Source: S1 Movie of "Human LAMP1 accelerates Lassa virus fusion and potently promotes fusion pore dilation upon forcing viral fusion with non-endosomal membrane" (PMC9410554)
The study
The authors follow HIV-1-based pseudoviruses carrying the Lassa virus glycoprotein as they enter human A549 or chicken DF-1 cells, and ask what human LAMP1, an intracellular receptor for this virus, does during entry.

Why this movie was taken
It is an example of one particle tracked in a live DF-1 fibroblast expressing wild-type human LAMP1, using the ordinary endosomal route. Particles were bound in the cold, then warm medium was added and imaging began. Each carries two markers: mCherry (red), free inside mature particles and able to leave if a large enough opening forms, and YFP-Vpr (green), held in the viral core and dimmer at acid pH. Both together look yellow. The cell itself is unlabelled. Frames are maximum projections of 4 planes 1.5 µm apart, taken every 6 s on a 60x widefield DeltaVision microscope. Clock in min:s; scale bar 2 µm. Playback is slowed in two stretches, so follow the clock. A white arrow was added by the authors.

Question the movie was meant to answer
How do the red and green signals of a single particle change over time, and when, relative to each other?

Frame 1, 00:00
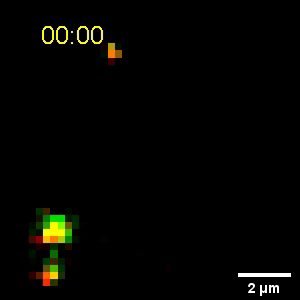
Each pseudovirus is an HIV-1 core in an envelope studded with Lassa glycoprotein, and the host is a chicken fibroblast given human LAMP1. From other work, Lassa virus binds matriglycan on surface α-dystroglycan, is taken up into endosomes, and switches to LAMP1 as the pH falls. Acid then drives the glycoprotein to fuse the viral and endosomal membranes.

The two markers separate steps that a single dye would merge. YFP-Vpr stays with the core and reports pH: it should dim if the particle's interior acidifies and recover if a fusion pore connects it to the neutral cytosol. Free mCherry should escape only if that pore becomes wide enough for a protein. The order and spacing of these changes in one particle are what the experiment probes.

At the start of warming, three separate spots carry both markers, so these particles appear to retain their contents and have a YFP-Vpr signal that is not fully quenched. The isolated one is weighted toward mCherry, which could mean mild acidification or simply uneven packaging; one frame cannot tell. The largest spot may hold several virions. The slight offset between markers probably reflects movement between exposures or channel misalignment, not release. Whether any particle is already internalised is unknown, because the cell is unlabelled.

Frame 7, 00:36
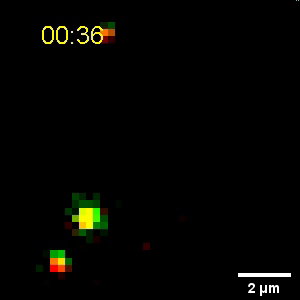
The particles are moving but have not released their contents: all three spots still carry both markers after 36 s. None shows sustained loss of mCherry or dimming of YFP-Vpr, so there is no sign yet of strong acidification or of a protein-sized pore. Their shifting marker balance comes and goes between frames, within flicker.

The largest spot travels about 1.3 µm, mostly in the first 24 s, and then slows. Its neighbour moves about 0.5 µm, so the two separate and are not held in one rigid carrier. All three also share a component of motion, probably drift of the cell or stage. The extra travel averages only a few hundredths of a µm per second, well below typical microtubule-motor runs. Sliding on the surface, actin-linked movement or early endosome motion could each explain it, so motion does not prove uptake.

The markers are offset in much the same direction in all three particles, which favours channel misalignment over differences between virions.

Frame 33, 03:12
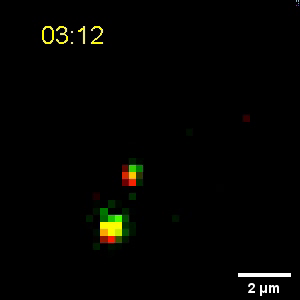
The smaller particle switches from lingering to travelling, which probably marks a carrier beginning transport, with its contents still intact. Until 02:00 it stays about 2 µm from the large spot. It then closes in, touches it at 02:24 and is about 2 µm away on another side by 02:36, travelling about 4 µm relative to its neighbour between 02:00 and 03:12. Shared drift cannot explain that, and their separation argues against a lasting shared compartment.

The net speed is about 0.06 µm/s, but half of the journey happens between 02:24 and 02:36, at roughly 0.16 µm/s or more. That uneven pace fits a short motor-driven endosomal run. Actin-linked or surface movement remains possible, so uptake is more plausible but unproven.

The small particle looks weighted toward mCherry at 02:24, yet YFP-Vpr is clear again by 02:48. With the particles so close, this brief shift is not good evidence of acidification and recovery. Both spots retain mCherry, so no protein-sized pore is evident. The third, isolated particle moves about 1.9 µm and leaves the field, farther than the shared drift, rather than releasing its contents.

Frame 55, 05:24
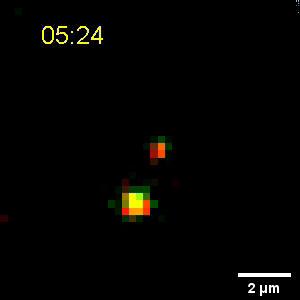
The smaller particle has stopped travelling relative to its neighbour, so the earlier burst looks like a transient run followed by a pause. From 03:12 to 05:24 the two stay about 2.2 to 2.5 µm apart while both shift about 1.3 µm in the same direction. Drift of the cell or stage explains this most simply, though movement of the underlying cytoplasm or membrane could also contribute. Pausing between runs is common for endosomes, but a surface-bound virion could also become confined.

Both particles still hold mCherry, so neither has opened a protein-sized pore. YFP-Vpr in the small particle is clear through 05:00 but weaker at 05:24, leaving that spot dominated by mCherry. This could be the start of acidification, which would place the virion in an endosome connected to the acidifying lumen. However, it is a single time point, and similar dips have reversed before. Continued dimming with mCherry retained would support acidification; recovery would point to flicker or a focus change.

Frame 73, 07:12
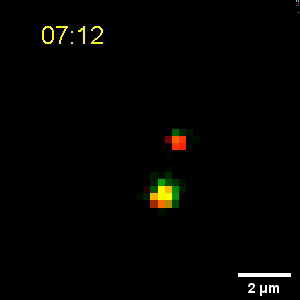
The smaller particle has not passed a clear step in entry, but its YFP-Vpr now runs at a lower level than before. From 05:24 to 07:12 the core marker averages about a third below its level in the first five minutes, while mCherry is almost unchanged. The low value at 05:24 did not begin a steady acidification, because YFP-Vpr partly recovers at 05:36 and 06:36 before weakening again at 06:48 and 07:12. Shallow acidification in an early endosome would lower YFP-Vpr and spare mCherry in this way. Bleaching or a small focus change in a dim virion could do the same, and a brief, tiny pore cannot be excluded for the rises.

mCherry fades at 06:36 but returns by 06:48, so it was not released. No protein-sized pore is evident.

The particles remain about 2 µm apart while both shift roughly 1 µm the same way, so the small particle's pause continues. The larger spot keeps both markers, with no abrupt acidification or release evident.

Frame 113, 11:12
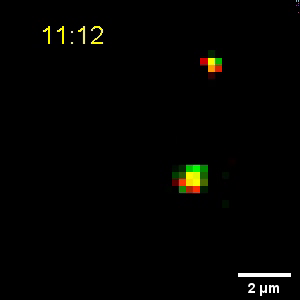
The smaller particle has left its pause and moves away from its neighbour with its contents intact, so it is being relocated but has not visibly fused. The gap grows from about 2.0 µm at 07:12 to 3.3 µm by 08:24 and 4.2 µm by 10:00, then nearly levels off. Drift alone cannot produce that. At roughly 0.02 µm/s or less, the net travel is slower than the earlier burst. It could reflect an endosome making brief runs between stalls, or slow actin-linked or surface movement, so uptake remains unproven.

The YFP-Vpr dip at 07:12 did not become acidification: the marker is clearer at 08:24, weak again at 09:12 and strong at 10:00. This repeated reversal favours flicker in a dim virion over stepwise pH changes. mCherry is weak at 10:00 but returns by 10:24, ruling out its full release. The larger spot also keeps both markers. Neither particle shows sustained acidification or a protein-sized pore.

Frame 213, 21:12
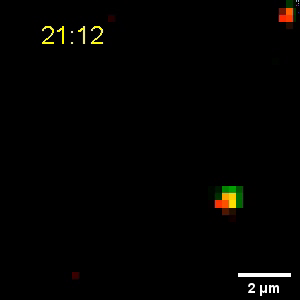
The smaller particle is still being carried away from its neighbour with its contents intact, and its YFP-Vpr dims toward the end, a possible start of acidification. The near-plateau in their separation was temporary: the gap widens from about 4.4 µm to 7 µm by 18:00, then changes little. That net rate, under 0.01 µm/s, suits slow actin-linked or cytoplasmic movement, or rare endosomal runs between long stalls. Both particles also shift together by more than 1 µm, probably by drift.

The small particle's YFP-Vpr stays clear through 18:00, then falls with flicker to about half by 20:00–21:12, while mCherry holds. This is more lasting than earlier dips. However, the particle nears a corner of the field, and YFP-Vpr images are offset toward that corner, so some of its signal is cut off before mCherry is.

The larger spot shows no matching fall here: its YFP-Vpr is nearly level from 16:12 to 21:12. Since the start, though, it has slid gradually to just over half, while mCherry has lost about a fifth or less. Bleaching, focus or a very slow acidification could each produce that. Both particles retain mCherry, so no protein-sized pore is evident.

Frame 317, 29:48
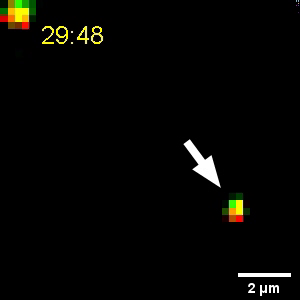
The arrowed particle, the "larger spot" of my earlier notes, remains intact and nearly stationary. It wanders within less than about 1 µm over more than eight minutes, which suits a tethered or stalled endosome, though a confined surface virion would look the same. Its slow loss of YFP-Vpr continues: the marker falls by about a quarter between 22 and 29 min, with mCherry almost level. Values are lowest between 28:48 and 29:24 and a little higher at 29:48, which is within flicker, so there is no abrupt acidification. Bleaching of YFP or a slight, slow drop in pH could explain the slide. mCherry is still concentrated in the spot at 29:48, so no protein-sized pore is evident. The signal is now compact enough to be one virion, so my suggestion of several is not needed, and this particle, not the smaller one, is the authors' subject.

The smaller particle keeps mCherry with weak YFP-Vpr at 22:48, but leaves the field by 24:48, so its possible acidification stays unresolved. Another doubly labelled particle enters by 26:24 with its contents retained.

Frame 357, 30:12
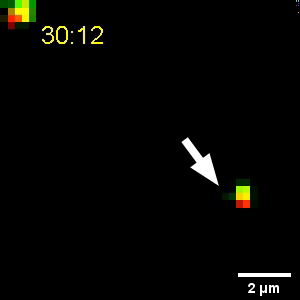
The arrowed virion still has its contents and has not visibly acidified or fused: YFP-Vpr and mCherry both remain bright in one compact spot at every 6 s time point. YFP-Vpr is not quenched, so the core is probably still at near-neutral pH, on the surface or in a weakly acidified endosome. The slightly lower mCherry at 30:12 is within flicker and is not release through a pore.

The particle shifts about 0.6 µm while the virion near the field edge barely moves, so drift alone does not explain it. At roughly 0.02 µm/s, this small step still fits the local wandering seen earlier, as expected of a loosely tethered endosome or a confined surface virion. The markers separate sideways at 30:00 and 30:06 but realign by 30:12, probably because the particle moved between exposures rather than because mCherry left the core.

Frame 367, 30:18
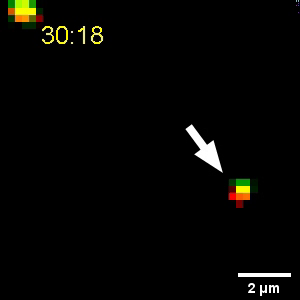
The arrowed virion remains sealed, with no sign of fusion in this 6 s step. YFP-Vpr and mCherry both stay bright and largely overlap, so the core still shows no strong acid quenching, and no opening wide enough to empty the particle of mCherry is evident. The small redistribution of YFP-Vpr and mCherry within the spot is no larger than earlier flicker.

mCherry extends slightly beyond YFP-Vpr on one side, but this is not good evidence of leakage. Protein escaping into the cytosol should dilute within seconds and leave the spot dimmer, whereas mCherry here stays concentrated. The virion near the field edge shows a broadly similar offset, which again favours channel misalignment, with some movement between exposures.

The arrowed virion shifts by only about 0.2 µm, continuing its confined wandering. That still does not distinguish a tethered endosome from a virion held at the surface.

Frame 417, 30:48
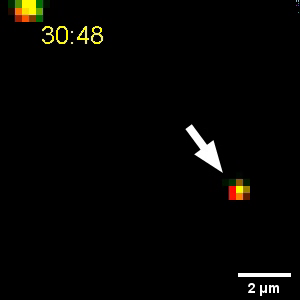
The arrowed virion may be starting to acidify: its YFP-Vpr falls while its mCherry stays concentrated, as expected if protons reach the core before any protein-sized pore opens. YFP-Vpr is still strong at 30:30, then averages about a third lower from 30:36 to 30:48, where it is weakest; mCherry loses only about a tenth. The core marker is not lost, since the centre of the spot still carries both signals. If this is acidification, it is partial and would place the virion in an endosome whose lumen is turning acidic.

The virion near the field edge keeps strong YFP-Vpr over the same seconds, which makes general bleaching or a focus shift across the whole field less likely. A small focus change of the arrowed virion alone is still possible, and its lower values before 29:30 reversed, so this fall must persist to count. The arrowed virion barely moves, so the dimming does not accompany a transport run.

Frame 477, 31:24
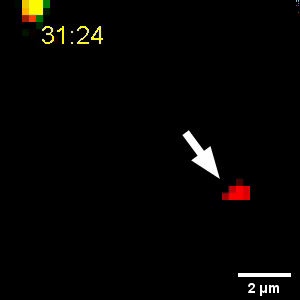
The arrowed virion's interior has now acidified, so this particle is almost certainly inside an acidic endosome. The loss is uneven: after the partial fall from 30:36, more than half of the remaining YFP-Vpr goes in the single step from 30:54 to 31:00, some lingers at 31:06, only a trace is left at 31:12 and none is detectable at 31:18. The whole decline takes about 40 s, most of it in under 20 s. mCherry, which resists acid far better, stays concentrated, so no protein-sized pore has opened. The virion near the field edge keeps strong YFP-Vpr, which argues against bleaching or a field-wide focus change. Loss of the core itself could also remove YFP-Vpr, but is unlikely with mCherry retained; recovery of the signal would exclude it.

The endosome's proton pump probably lowers lumenal pH, with protons leaking across the viral envelope. The steep phase could also reflect merging with a more acidic compartment. Just after the steepest loss, between 31:00 and 31:06, the virion jumps about 0.8 µm while the edge virion stays put, which fits a brief endosomal run. A faint mCherry-only speck appears about 2 µm away at 31:06 and meets the virion by 31:18–31:24. It may be another, already acidified particle, or noise; dimming began before it arrived.

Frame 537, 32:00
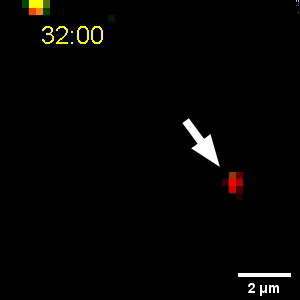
The arrowed virion stays sealed and strongly acidified, apart from a trace of YFP-Vpr that returns at the end. The marker is undetectable through 31:42, then a trace reappears within the mCherry spot at 31:48, 31:54 and 32:00. It amounts to only about one twentieth of the signal before acidification, does not grow, and covers a small part of the spot. Three successive time points make pure noise less likely, so the core was probably quenched rather than lost. A brief, slight rise in endosomal pH would explain the trace most simply. A small fusion pore open to the neutral cytosol should brighten YFP-Vpr much more strongly, though a pore that flickers open cannot be excluded.

mCherry remains concentrated in the particle, so no pore wide enough for protein escape has opened. Its slightly weaker signal at 31:48 and 32:00 is within flicker. The faint mCherry-only speck is last separable at 31:30 without adding lasting signal to the virion, so it gives little evidence of a second particle joining. A strong, sustained YFP-Vpr signal would support fusion.

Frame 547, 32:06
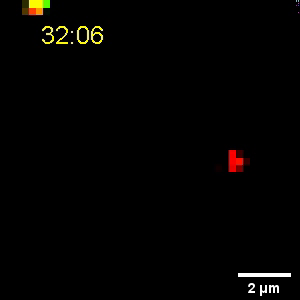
The arrowed virion is still sealed and acidic, and its endosome has probably just made a short move. The YFP-Vpr trace seen from 31:48 to 32:00 is weaker still at 32:06, so it was not the start of stable fusion, which should keep the core marker bright. A small, passing pH fluctuation explains it best, although a pore that flickered open and shut cannot be excluded.

mCherry is fully retained, so no protein-sized pore has opened.

The virion shifts about 0.8 µm in 6 s, roughly 0.14 µm/s, while the virion near the field edge stays put with YFP-Vpr strong. Drift therefore cannot explain the step. It matches the jump made between 31:00 and 31:06 and exceeds the usual shifts between time points, which are below about 0.3 µm. Such isolated steps in an acidified compartment fit short motor-driven endosomal runs, though one step cannot identify the motor.

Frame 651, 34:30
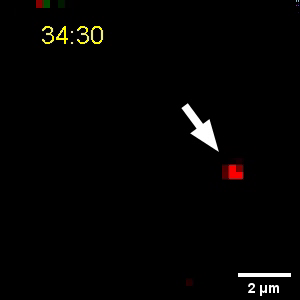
The arrowed virion sits in an acidic endosome without fusing: YFP-Vpr stays undetectable at every time point from 32:24 to 34:30, about three minutes after it was lost, while mCherry remains compact, recovering from single dips at 33:36 and 34:12. This persistence supports true acidification over the flicker-like dips seen earlier, and means the trace at 31:48 to 32:00 did not lead to stable fusion. The envelope therefore still holds its mCherry, with no sign of a pore restoring neutral pH. Acid exposure alone has not triggered immediate fusion; the glycoprotein may be waiting for LAMP1 engagement, lower pH or enough cooperating trimers, none of which is visible here.

The step at 32:06 continues for about another 0.4 µm to 32:12, and the virion then falls back most of the way by 32:48 and stays within about 0.3 µm. This looks like a short out-and-back excursion rather than sustained transport; a motor pulling against a tether is one possible cause.

The virion near the field edge becomes mCherry-dominated by 33:48, but this is probably the edge cutting it off: YFP-Vpr images lie slightly farther toward that edge than mCherry, so they vanish first. It no longer serves as a bleaching control.

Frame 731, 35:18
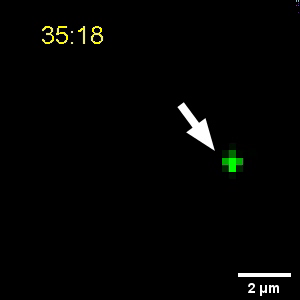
The arrowed virion has fused: its interior returns to neutral pH and its mCherry escapes within a single 6 s interval. At 34:36 mCherry is still concentrated and YFP-Vpr quenched. By 34:42 YFP-Vpr is bright and mCherry undetectable, and this holds through 35:18. Recovery shows that the core was quenched rather than lost at 31:24, and that it now meets the cytosol. Viral lysis inside an acidic endosome would release mCherry without restoring YFP-Vpr; endosome rupture could do both but is less likely.

YFP-Vpr returns to about its level just before quenching, not to its roughly twofold higher starting level. The slow slide over the first half hour was therefore probably mostly bleaching or focus, because neutral cytosol should have reversed an acid effect.

The pore must have opened and widened to a few nanometres, enough for mCherry, in under about 6 s, so the order of the two steps is unresolved. A faint mCherry speck at the field edge at 34:42 argues only weakly against a missed exposure; the persistence of the loss is stronger evidence.

Fusion follows YFP-Vpr loss by nearly three and a half minutes. That wait may reflect LAMP1 engagement or further acidification, and LAMP1 may aid pore widening, but this particle alone cannot show it. The core stays within about 0.5 µm, perhaps still near the endosome.

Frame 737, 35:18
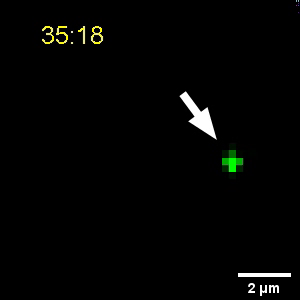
No biological time passes here: the clock stays at 35:18 and the core is identical, so this adds no evidence beyond the fused state already described. The core keeps bright YFP-Vpr and no detectable mCherry, the condition it has held since 34:42.

For this one particle, the order is therefore a partial fall of YFP-Vpr from 30:36 and a steep loss between 30:54 and 31:12, all with mCherry retained, then more than three minutes as a sealed, acidified virion, then YFP-Vpr recovery and mCherry loss within the same 6 s interval. Those last two steps cannot be ordered at this sampling rate, but their closeness means any small pore that passed protons without passing protein was short-lived. Whether human LAMP1 speeds that widening would need a comparison with cells lacking it. The core's later fate, including uncoating, is not shown.

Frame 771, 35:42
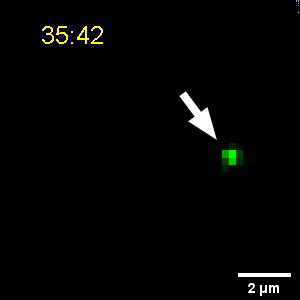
The fused particle's core stays exposed to neutral pH, and no new step occurs in these 24 s. YFP-Vpr is bright at every time point and mCherry remains undetectable, now a full minute after both changed at 34:42. YFP-Vpr averages about a sixth lower from 35:18 to 35:42 than in the preceding half minute, with dips at 35:30 and 35:42. That is close to flicker, but it could be the beginning of Vpr leaving the core, which in other pseudoviruses starts soon or some minutes after fusion and proceeds over minutes (PMC4625717).

The persistence matters because the sealed virion took only about 40 s to lose YFP-Vpr when it acidified. Had the pore closed again within a still-acidic endosome, strong dimming would probably have begun by now, so a lasting opening to the cytosol is the better explanation. Sustained mCherry loss likewise confirms release rather than a transient dip.

The core shifts by only about 0.2 µm and shows no visible dispersal. It may still sit at the fused endosomal membrane or be trapped in dense cytoplasm nearby; the unlabelled cell cannot distinguish these.

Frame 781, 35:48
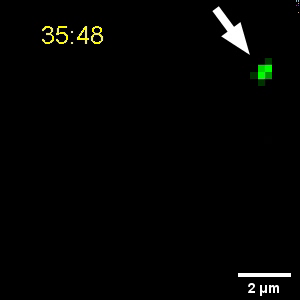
The fused particle's core suddenly relocates, probably by a fast motor-driven run. Labelled only by YFP-Vpr, it moves about 3.5 µm in 6 s, or at least 0.6 µm/s, after shifting only about 0.2 µm over the previous 24 s. That speed is typical of dynein or kinesin on microtubules and is too far for likely free diffusion of an object this size in cytoplasm.

The core may be riding on the fused endosome, still attached to its membrane, or it may be free and have engaged a motor itself, as HIV-1 cores are known to do. The unlabelled cell cannot separate these, and with no second particle in view, a stage jump cannot be excluded. Lasting entrapment in dense cytoplasm, which I suggested at 35:42, now looks less likely.

YFP-Vpr remains bright and compact and mCherry undetectable, so the core shows no reacidification or visible dispersal during the move.

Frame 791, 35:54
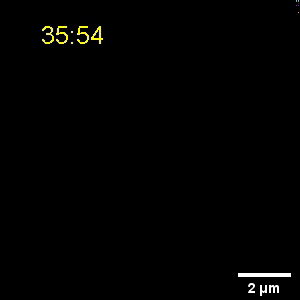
The fused particle's core is no longer detectable, most simply because it has travelled out of the field or out of the imaged depth. At 35:48 its YFP-Vpr was still bright and compact, about 1.3 µm from the nearest field edge. Another run at the roughly 0.6 µm/s of the previous step would cover that distance in about 2 s. A stage or focus shift could have the same result, and one blank time point could also be a missed exposure.

Other explanations fit the speed less well. Reacidification after pore closure would probably be slower, since quenching of the sealed virion took about 40 s. Fused HIV-1 cores are known to shed fluorescent Vpr, but gradually, over minutes or longer (PMC4625717), whereas this core was bright 6 s earlier.

The authors' arrow is also gone, so tracking has probably ended. The loss leaves the fusion sequence unchanged, while the core's fate remains unknown.

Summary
Lassa-glycoprotein pseudovirus must reach an acidic endosome, where low pH and LAMP1 favour fusion with the endosomal membrane; the virion's two markers separate these steps. For about 30 min after warming, the tracked virion keeps both markers, either on the surface or in a weakly acidified endosome. Its YFP-Vpr slides to roughly half while mCherry falls much less. From 30:36 YFP-Vpr drops further, is lost steeply between 30:54 and 31:12 and is undetectable by 31:18, while mCherry stays concentrated. The virion is therefore acidified but sealed, almost certainly inside an endosome. A YFP-Vpr trace around 31:48–32:12, about a twentieth of the earlier signal, does not last. Between 34:36 and 34:42 YFP-Vpr returns and mCherry disappears, as expected if a fusion pore neutralises the interior and widens enough to pass protein. YFP-Vpr returns to its level just before quenching, not to its starting level, so the slow early slide was probably mostly bleaching or focus. The core keeps YFP-Vpr for another minute, relocates about 3.4 µm by 35:48 and is gone at 35:54. Neighbouring particles show no resolved fusion.

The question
The particle goes from double-labelled, to mCherry only, to YFP-Vpr only. YFP-Vpr dims first, from about 30:36 and mostly between 30:54 and 31:12, with mCherry retained (30:48, 34:30). Nearly three and a half minutes after YFP-Vpr is lost, it recovers and mCherry vanishes within one 6 s interval (34:36 to 34:42), a state held until 35:48. The movie answers clearly how the signals change and that acidification precedes fusion. It answers only partly how pore opening and widening are spaced: any small-pore stage lasted under about 6 s. The markers can reveal a longer stage, because in a companion movie YFP-Vpr returns by 42:54 and mCherry persists to 43:12. One particle, without a LAMP1-free comparison, cannot show what LAMP1 contributes.

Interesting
1. The acidified virion waits over three minutes before fusing. LAMP1 engagement, further acidification or glycoprotein cooperation could set this delay. In other work LAMP1 raises the pH at which Lassa glycoprotein fuses but is not strictly required (PMC5750398). The delay is clear in this particle; its cause is a guess. Many particles could be timed with and without LAMP1, alongside a ratiometric pH sensor.

2. Acidification comes late but ends abruptly, and the virion near the field edge keeps YFP-Vpr meanwhile. The virion then jumps about 0.8 µm at 31:06, just after the steepest loss. Each endosome may acidify on its own schedule, perhaps by merging with an acidic compartment. I am fairly confident of the timing and unsure of the cause. Labelled Rab5, Rab7 and LAMP1, or a surface-quench test of uptake, would help.

3. The core stays put for about a minute after fusion, then moves at about 0.6 µm/s. It may ride on the endosome or recruit its own motor. Confidence is low, because a stage jump is possible with no reference particle in view. Faster imaging with labelled membranes and microtubules, plus nocodazole or dynein inhibition, would test it.

